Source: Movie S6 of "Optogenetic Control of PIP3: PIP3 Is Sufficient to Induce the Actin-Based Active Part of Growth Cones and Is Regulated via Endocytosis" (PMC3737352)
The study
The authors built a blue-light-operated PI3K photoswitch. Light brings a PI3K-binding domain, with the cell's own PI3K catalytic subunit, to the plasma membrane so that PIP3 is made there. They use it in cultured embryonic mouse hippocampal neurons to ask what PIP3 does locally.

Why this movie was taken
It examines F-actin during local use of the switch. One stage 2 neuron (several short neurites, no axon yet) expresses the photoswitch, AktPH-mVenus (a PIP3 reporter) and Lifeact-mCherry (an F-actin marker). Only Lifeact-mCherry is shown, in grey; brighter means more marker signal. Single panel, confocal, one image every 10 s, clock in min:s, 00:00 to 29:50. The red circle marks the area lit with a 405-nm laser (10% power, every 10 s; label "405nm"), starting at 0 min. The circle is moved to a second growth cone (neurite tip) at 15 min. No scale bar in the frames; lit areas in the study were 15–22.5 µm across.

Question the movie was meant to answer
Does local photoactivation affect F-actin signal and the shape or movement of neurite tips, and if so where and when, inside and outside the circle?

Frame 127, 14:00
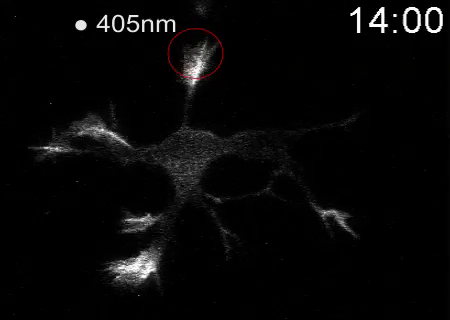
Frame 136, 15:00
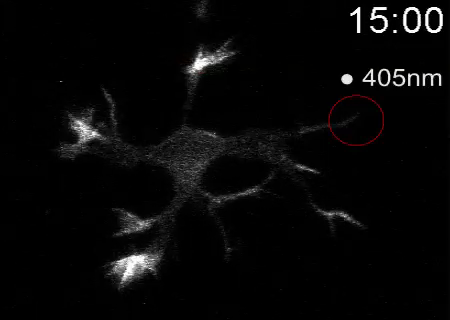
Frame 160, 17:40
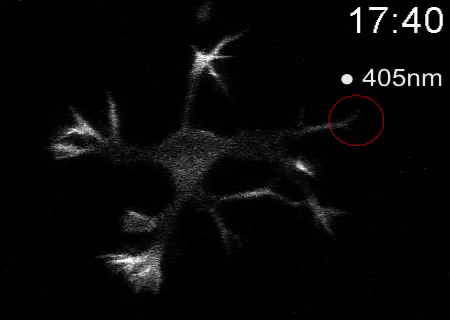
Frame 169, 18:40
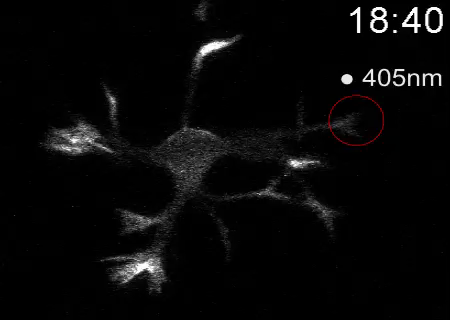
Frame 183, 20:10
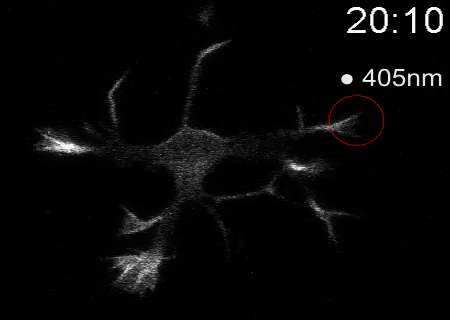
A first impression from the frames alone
An F-actin pulse seems to travel outward along an unlit process, like a growth-cone-like actin wave. Seen: the faint process brightens near the soma by 14:00-15:00. A small fan appears at its root at 15:20. A short bright segment lies part-way along at 16:10, the signal reaches nearer the fork by 17:00-17:40, and the fork itself is bright at 18:40. By 19:30 the process is dim again, and the new protrusion beside the fork is longer. The notes called this only brightening of lower processes. Known: hippocampal neurons make outward actin waves that begin as a fan at the neurite base. Inference: this is a wave, and it may feed the branches beyond the fork. It starts before the light moves and outside both circles, so it is probably spontaneous. The early part looks fast, so successive local brightenings are an alternative.

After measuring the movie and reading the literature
An unlit nerve-cell process carries an outward actin wave
In a part of one neuron that received no light, a bright patch of actin formed where a thin process leaves the cell and moved outward along it to a fork over about three minutes, once in thirty minutes, much like the already known growth-cone-like waves.

What cannot be tested comes first: there is no dark control, and the PIP3 reporter in this cell is not shown. Cause and any role of PIP3 are therefore open. What follows is one event in one process of one cell.

The thin process under the soma lies outside both lit circles. It is nearly dark, then brightens weakly over most of its length from about 13:30-14:10. From 15:10 a small fan opens at its root, where it meets a second, downward process. A strong actin patch then moves outward. The peak is near the root at 15:30-15:50, in the middle at 16:00-16:10, in the last third at about 17:10 and near the fork at 17:30-18:10. The rear moves as well: half-fall is 16:30 at the root and about 19:00 at the fork.

My first statistic was too kind. Unsmoothed, the order of peaks gives rho 0.89, not 0.98, and peak order alone also appears in 1 of 17 other windows of this process and 5 of 32 windows elsewhere. When rise, peak, fall and weighted time must all be ordered, the event passes with a 1.8 min delay. Three of 68 other windows pass, none in this process and only one outward, with a shorter delay, in the lower right branch. The same approach finds the known inward wave of Movie S7 (rho -1.00) and no outward wave in 48 unlit windows of S4. Repeated frames, drift and focus do not explain it.

Speed is 19-26 pixels per minute; two conflicting scales make that about 4-11 um/min, overlapping the paper's 6-8. A growth-cone-like actin wave is the simplest reading. It began before the light moved, but another neurite had been lit throughout, so 'spontaneous' is inference.

The idea that it feeds the branches is weaker. The protrusion beside the fork was up by 15:00, minutes before the wave arrived. Beyond the fork the signal is fainter and may include filopodia. The lower right branch does show its largest shortening of the movie as the wave approaches, like reported tip retraction, but that is one coincidence in time.

The source paper describes such waves, with a Lifeact example in Fig 3E, light-made ones in Fig 6 and a model in Fig 10B. For this cell it plots only the two lit tips; Figs S1 and S2 concern other experiments. Later papers find outward waves common. The event is real but of a known kind. What remains, its choice of process at a shared root and its fate at a fork, was seen once, and the 2009 paper likeliest to cover it could not be read.

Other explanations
Separate local brightenings in chance order: 12%. Stepwise peaks, reversals and the non-specific peak order favour it; the ordered rise, fall and weighted time and the front's side protrusions argue against.
Whole process brightening at once: 4%. True of the low early phase; the main pulse has a 1.8 min root-to-fork delay.
Filopodium of the lower right branch lying along the process: 3% for the main event. One does sweep onto the fork at 01:00-03:00, but from 15:20 to 17:10 the source is the root and the lower leg is dark. It may add signal to the distal legs from 17:40.
Focus, drift, bleaching or repeated frames: 1%.
Separate question of trigger: light acting at a distance, about 10%, not testable here.

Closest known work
Nearest: PMC3737352 (source, opened in passages and figures): same phenomenon, cell type, Lifeact marker and speed range. Left over: only this instance and its behaviour at a shared root and a fork.
PMC4805541 (Winans 2016, passages read): nearly all outward waves, 1-2 per hour, 2-3 um/min; this one may be faster.
PMC5741660 (2017, passages read): base-to-tip waves, 2-3 per hour per neurite, tip retraction as the wave arrives.
PMC5372798 (2017, passages read): waves made at the soma and distributed among neurites; no fork passage found in my word search.
PMC13538037 (2026, passages read): somatic wave with neurite retraction, then entry into a single neurite; close to the fan-then-one-process sequence here.
PMC12457675 (2025, passages read): waves on ridges; no fork passage found.
PMC2845293 (Flynn 2009, waves and branching): could not be opened; by title the likeliest to cover waves at branches.

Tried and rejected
Second outward wave at 2-5 min in the same process: distal end bright first, a filopodium lands on the fork; rho -0.43. Part of that period (4:00-10:40) does give rho 0.95 by peak order, but no window of this process passes the four-measure test.
Peak order as sole proof: rejected as non-specific.
Wave down the neighbouring process from the same fan: strong only in its first 15 px (41.7 at 15:30), 7 to 15 rise further down, no clear front.
Wave starting the new protrusion: wrong order in time.
Outward waves in unlit neurites of S4: 0 of 48 windows.
PIP3 with this wave, and a no-light control: cannot be run.

